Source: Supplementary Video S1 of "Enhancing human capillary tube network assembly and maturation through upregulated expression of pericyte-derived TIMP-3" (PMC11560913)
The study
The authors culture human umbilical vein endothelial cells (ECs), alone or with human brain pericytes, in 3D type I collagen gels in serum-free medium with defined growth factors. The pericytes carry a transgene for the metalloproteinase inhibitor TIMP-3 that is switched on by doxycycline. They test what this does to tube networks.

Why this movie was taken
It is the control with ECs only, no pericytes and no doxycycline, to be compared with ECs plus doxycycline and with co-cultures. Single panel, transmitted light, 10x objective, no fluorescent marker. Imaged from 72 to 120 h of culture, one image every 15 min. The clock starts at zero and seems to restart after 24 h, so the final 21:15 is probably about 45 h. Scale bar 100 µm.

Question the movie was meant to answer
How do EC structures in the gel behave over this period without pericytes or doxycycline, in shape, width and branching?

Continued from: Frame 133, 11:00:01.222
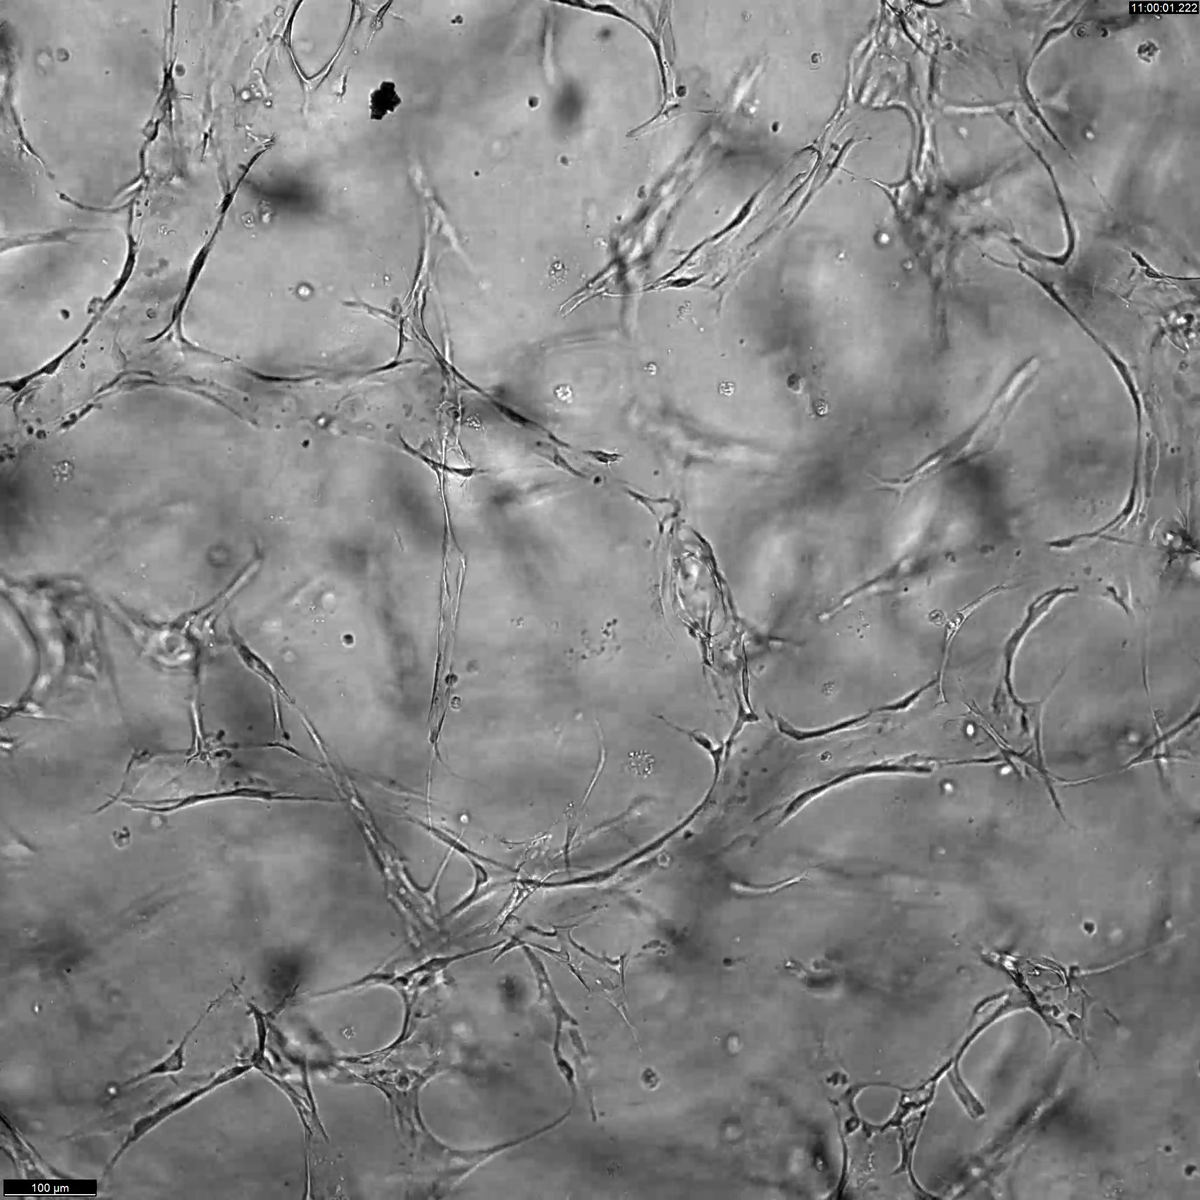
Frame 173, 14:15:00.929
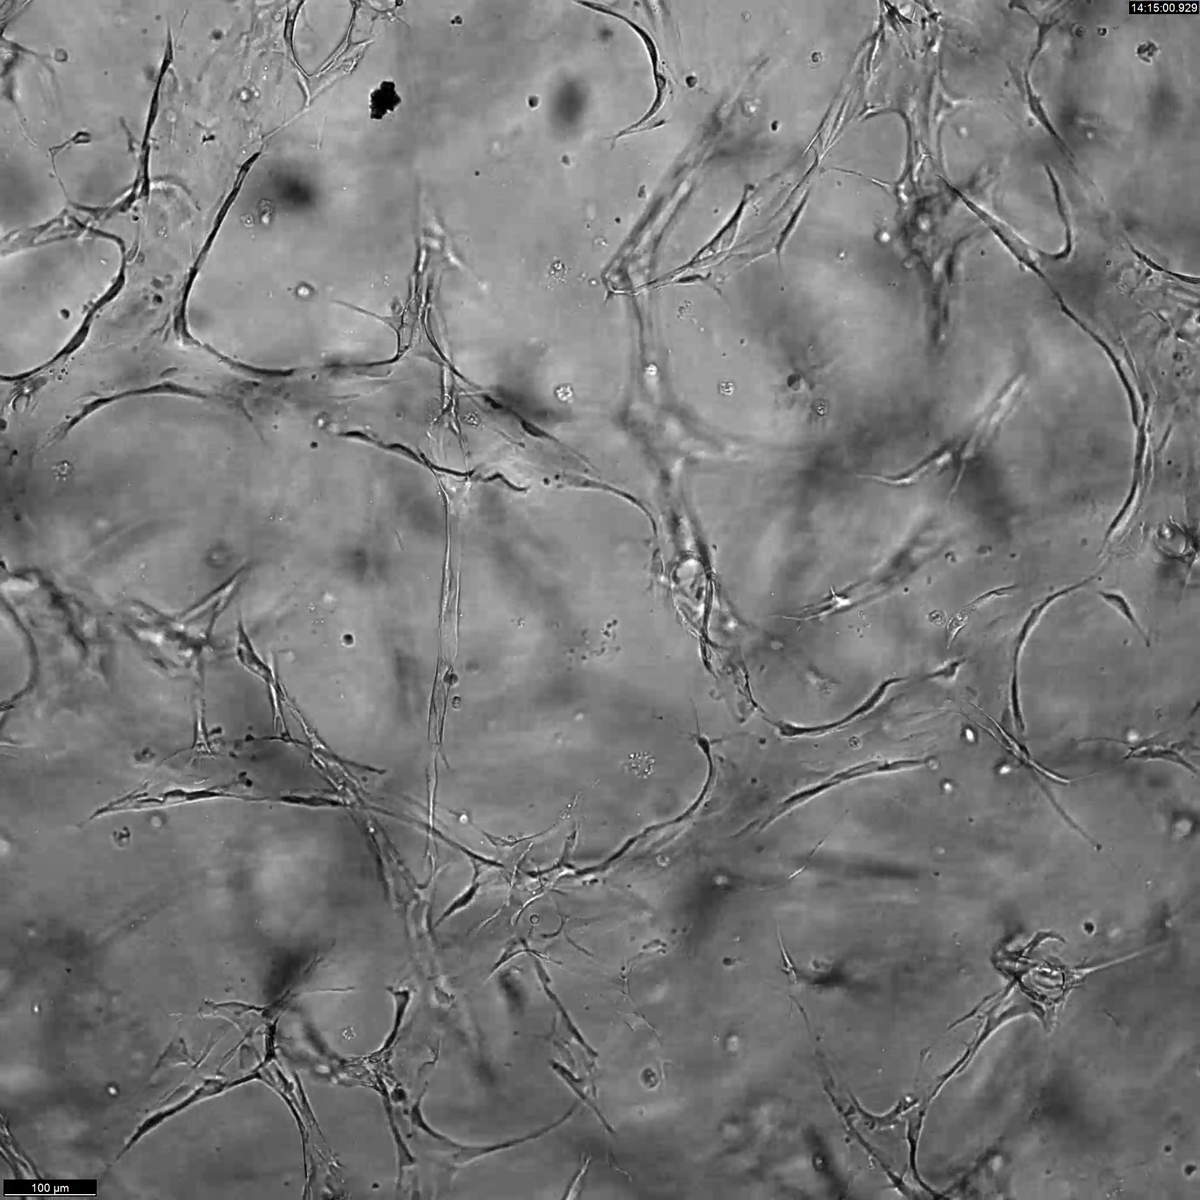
The ECs keep trading connections, now strengthening long routes while losing short loops. In the close-up, the lower wall right of the central junction lengthens along the cord, so two EC edges flank a clear corridor towards the braided cord. Its width changes little, which again favours ECs migrating along an existing matrix tunnel over fresh expansion. By mid-interval, a process from the far left reaches the left wall of the upper-left junction and holds.

A slanting cord from the upper middle gradually extends down to the braided cord, though part is out of focus. The braided cord keeps its link to the upper edge of the right-hand tube, but the large arc below lets go and ends in a spiked tip, probably under actomyosin tension.

At lower left, the loop loses its upper border and its link to the central junction. The round opening at lower right also breaks into an open curve late on, so it was not a stable, sealed lumen. Without pericytes, contacts remain easily reversible.

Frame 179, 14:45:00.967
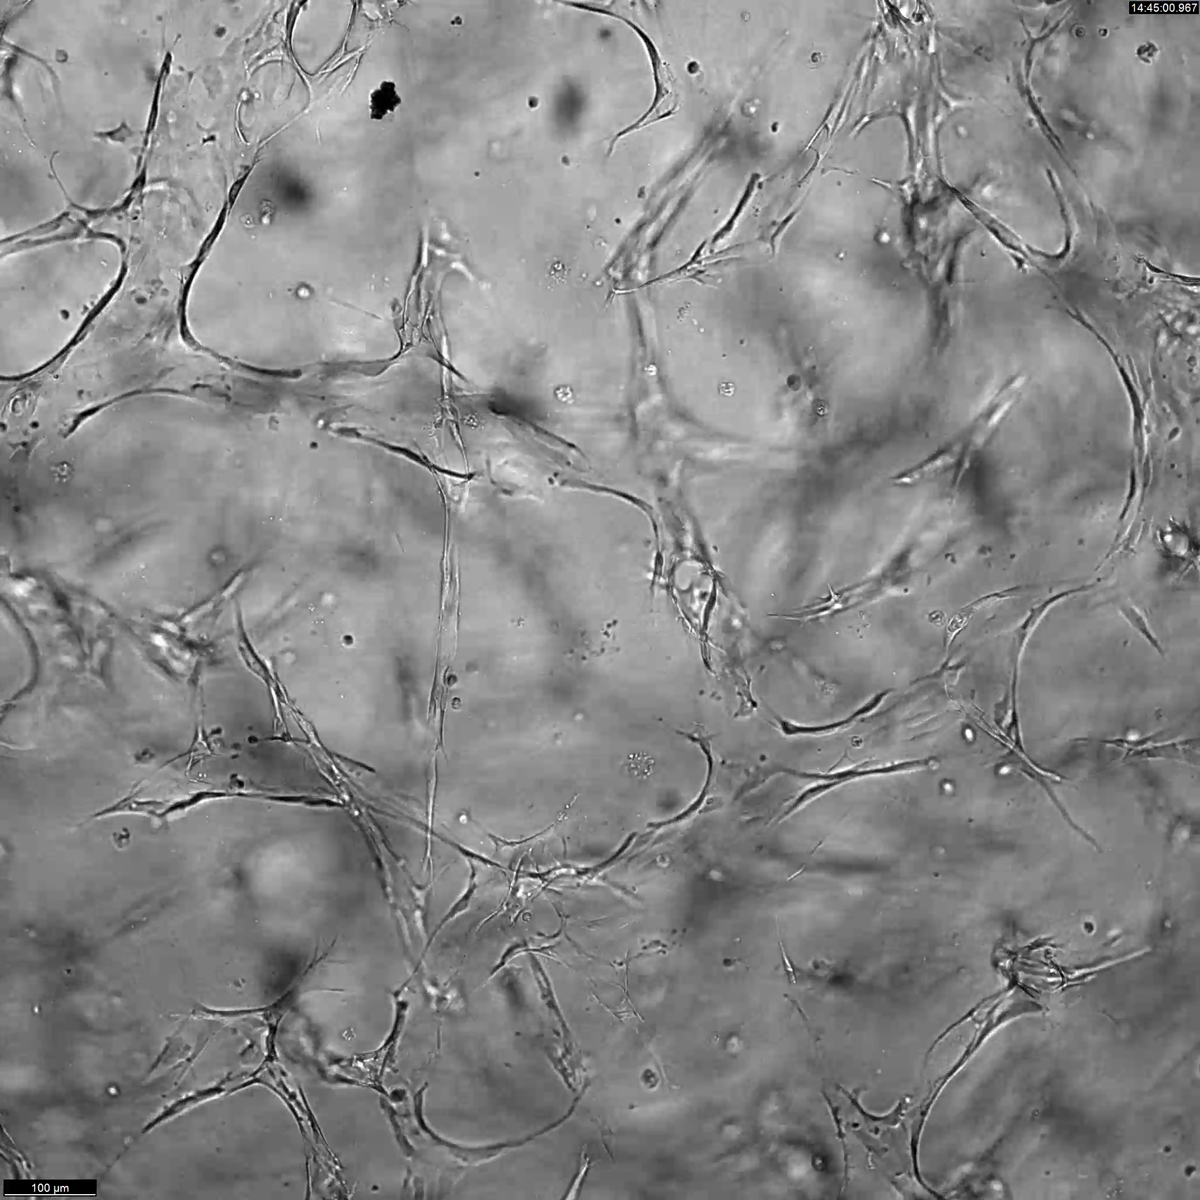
The ECs undo part of the corridor they had just lined. In the close-up, the lower wall right of the junction fragments by 14:30 and is gone by 14:45, leaving pale, granular material. The upper wall then separates from the edge leading to the braided cord and ends in a rounded tip. Nearby round bodies stay sharp, so defocus alone is unlikely; probably ECs lost adhesion and contracted or moved deeper. My earlier reading of a strengthening route was premature, though an empty matrix tunnel may remain for reuse.

New contacts form meanwhile. At lower left, a spindle hanging from the long arc extends late by roughly 60 µm, appearing to meet the cells below. The bottom arc also joins the neighbouring cord into a smooth U. At lower right, the oval opening in the spiky cluster collapses, whereas the braided cord keeps its clear oval. The network is still exchanging links, without general widening.

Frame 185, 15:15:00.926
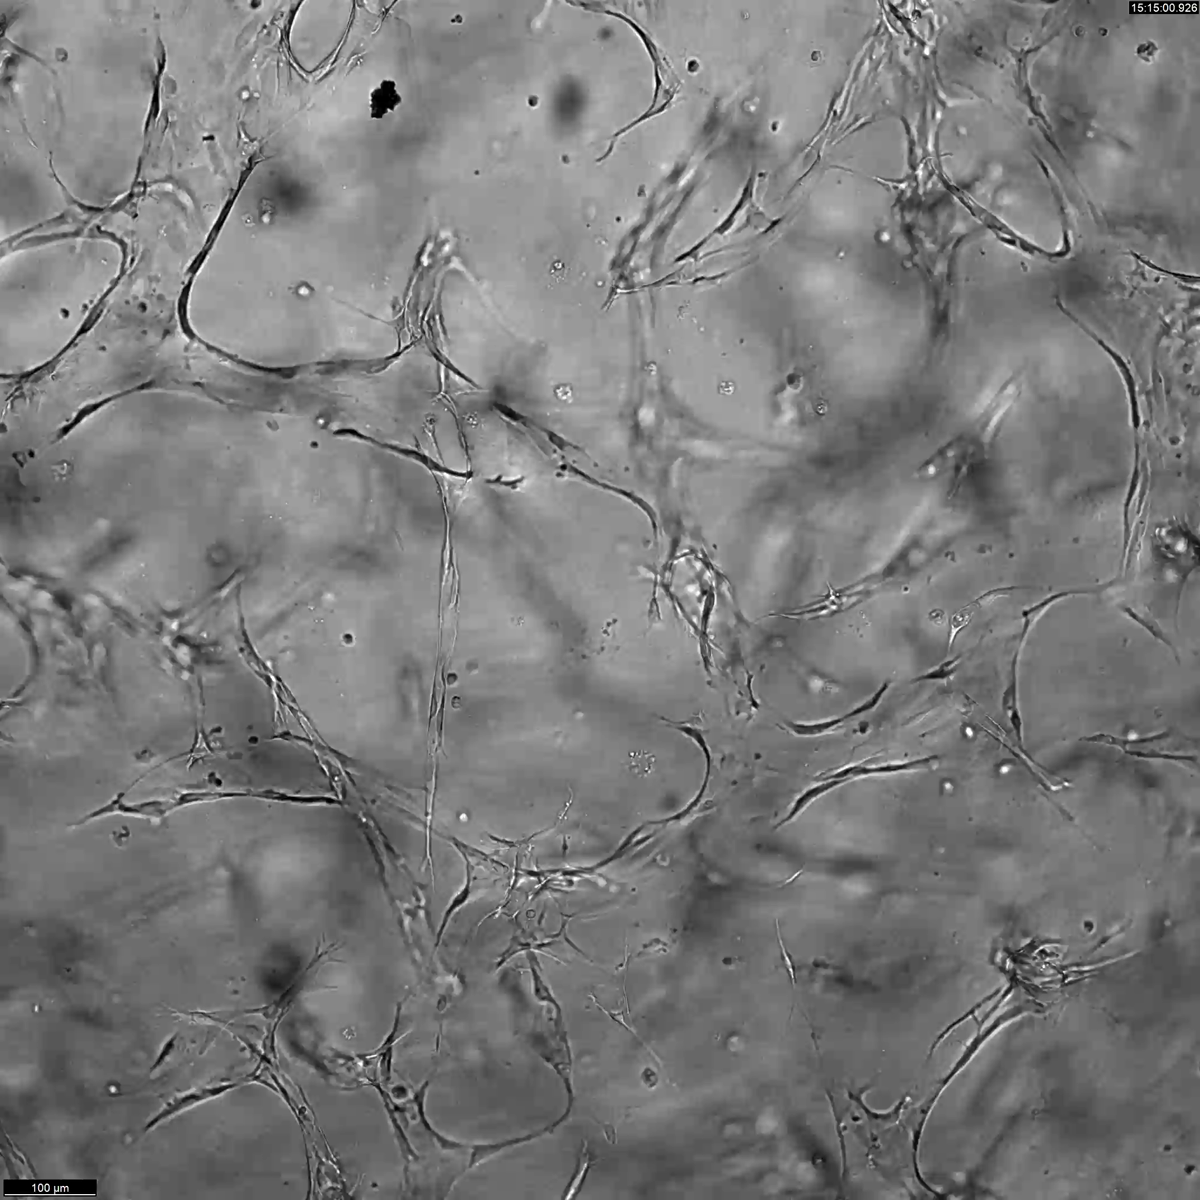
The ECs repair one side of the corridor that they had just broken. In the close-up, the cell edge leading to the braided cord first sends a thin process back to the remnant of the lower wall. That contact is gone by 15:15, leaving a short isolated fragment, while the upper wall has met the same tip and formed a continuous strand. A change of partner within about 15 minutes suggests ECs probing a shared matrix path, with actomyosin tension breaking the weaker contact. The lower wall remains open, so a sealed tube has not returned.

The braided cord's clear oval is now crossed by strands and its flank becomes spiky, so shifting cell processes again look likelier than a stable lumen. Other links fail: the upper-left junction's right wall ends in a spiky tip below the loop it had reached, and the lower-left spindle falls short of the cells beneath, making that contact transient at best.

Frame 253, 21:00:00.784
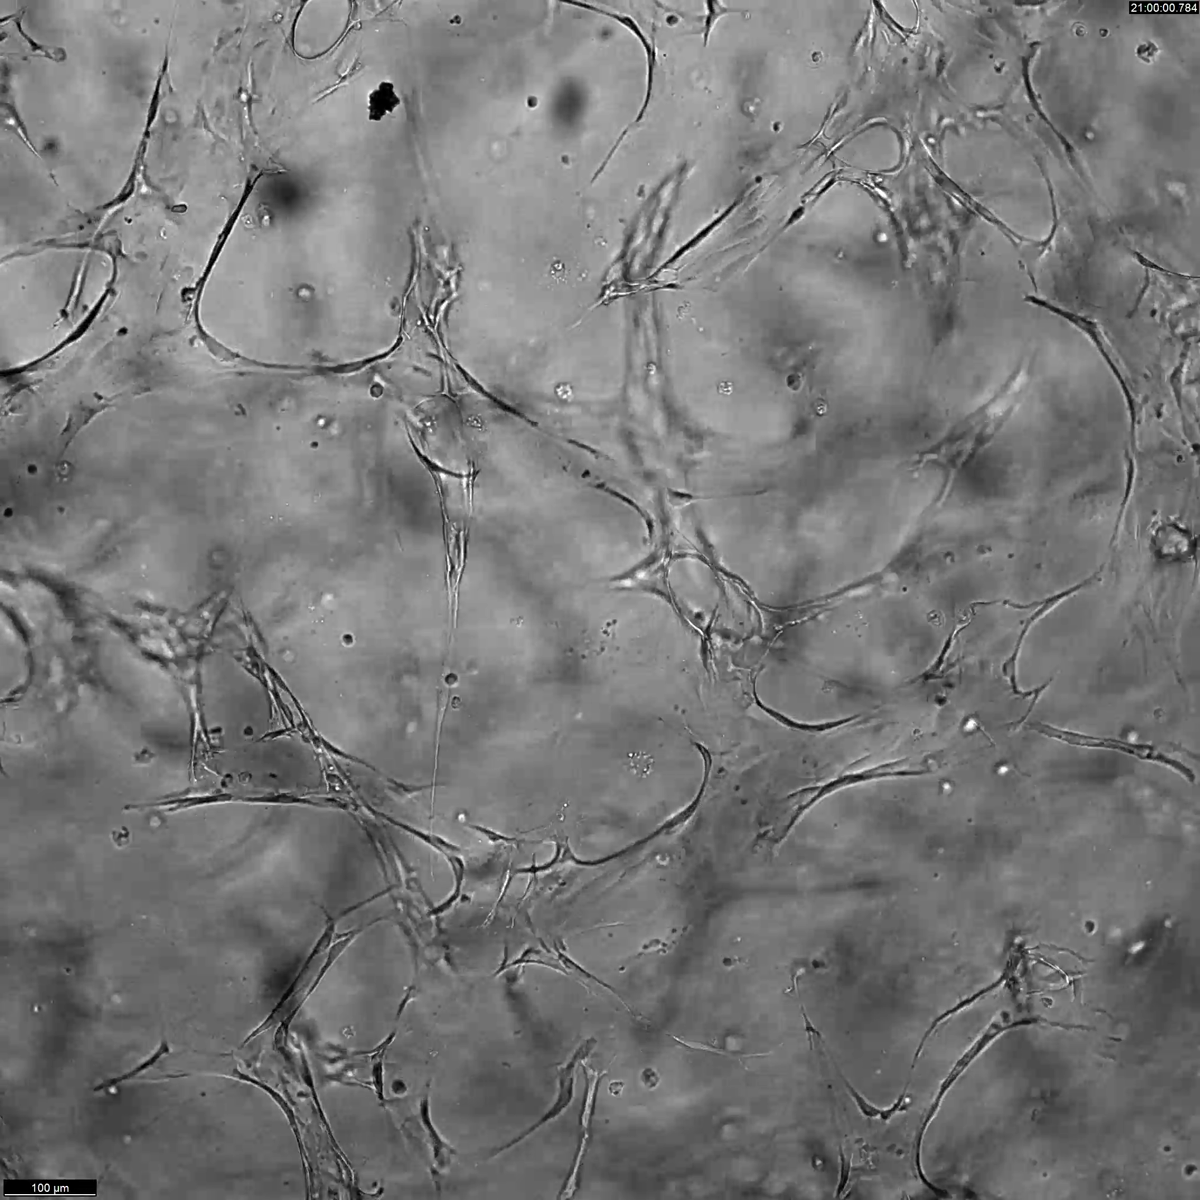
The endothelial network is shedding weakly held cords while reinforcing a few smooth arcs, and its broad trunks slowly widen. In the close-up, the corridor's lower wall draws in toward the upright cord over the first three hours, and its left-hand stretch fades to a remnant later. The upper wall persists as a taut curve, consistent with tension borne along one edge. The upright cord's two-walled part shortens steadily from the start of the interval until about 20:15, by roughly 170 µm in all (about 35 µm/h). It leaves a fine thread below, probably a retraction fibre still anchored to collagen. Such a steady pace suggests sustained actomyosin pull rather than one sudden release.

The braided cord regains a smooth-edged oval and joins the right-hand strand and the arc below. Because this opening has closed before, a lumen remains unproven. At lower left, a two-walled branch links late to the long diagonal cord, whereas the bottom U breaks apart. At lower right, separate strands meet in a V.

Meanwhile, the facing walls move apart at the upper-left junction, from about 78 to 96 µm, and in the right-hand tube, from about 59 to 67 µm, while nearby debris in the gel stays in place. ECs therefore lose slender links as their widest structures open.

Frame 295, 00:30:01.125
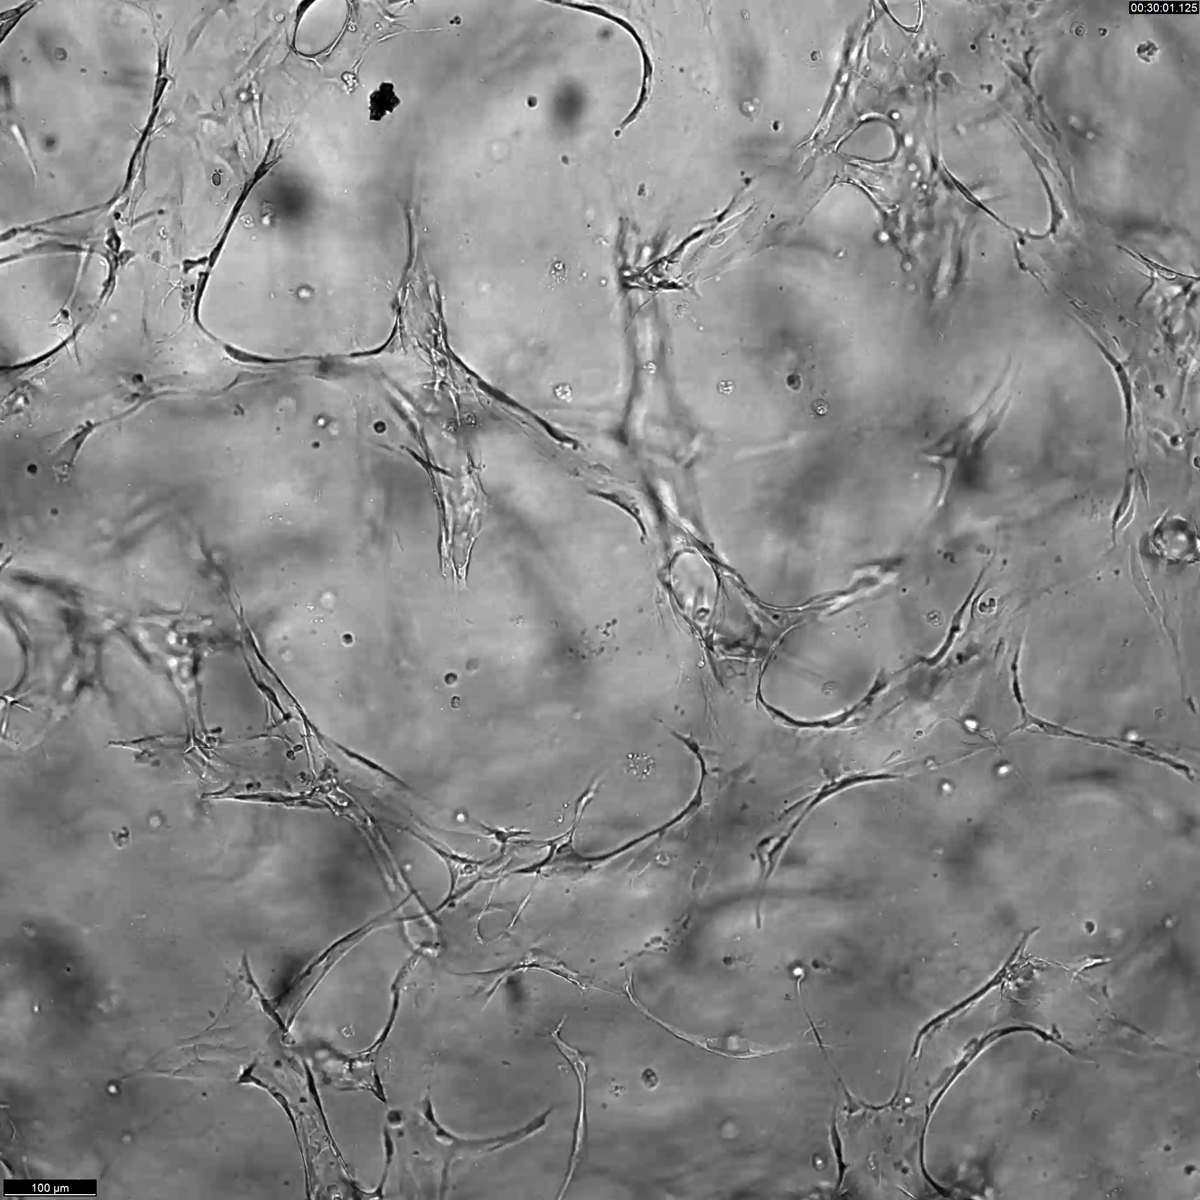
The ECs redistribute length and width within existing structures, 3.5 h on by a clock that has passed 24 h and restarted. In the close-up, the fine thread below the upright cord loses its lower anchor at about 22:00 and is gone by 22:30, as expected of a retraction fibre. The cord's two-walled part meanwhile reaches farther down its line until about 22:45. It then shortens by roughly 90 µm into a blunt, two-walled end about twice as wide (about 20 to 40 µm). Loss of the distant anchor before the recoil, and widening that accompanies shortening, fit actomyosin pulling the end back and spreading its cells, although lumen expansion could contribute. A second strand from the curved wall joins its left flank before parting near the lower end, while a fragment beneath the wall becomes a lasting link to it.

The braided cord's oval has stayed open throughout, so it is a better lumen candidate than before. The arc below joins its right-hand neighbour into a broad U, even as that neighbour loses contact with the far-right cord. Near the top, a long curved cord and the central upright tube withdraw their free ends by roughly 60 µm. Widening remains local.

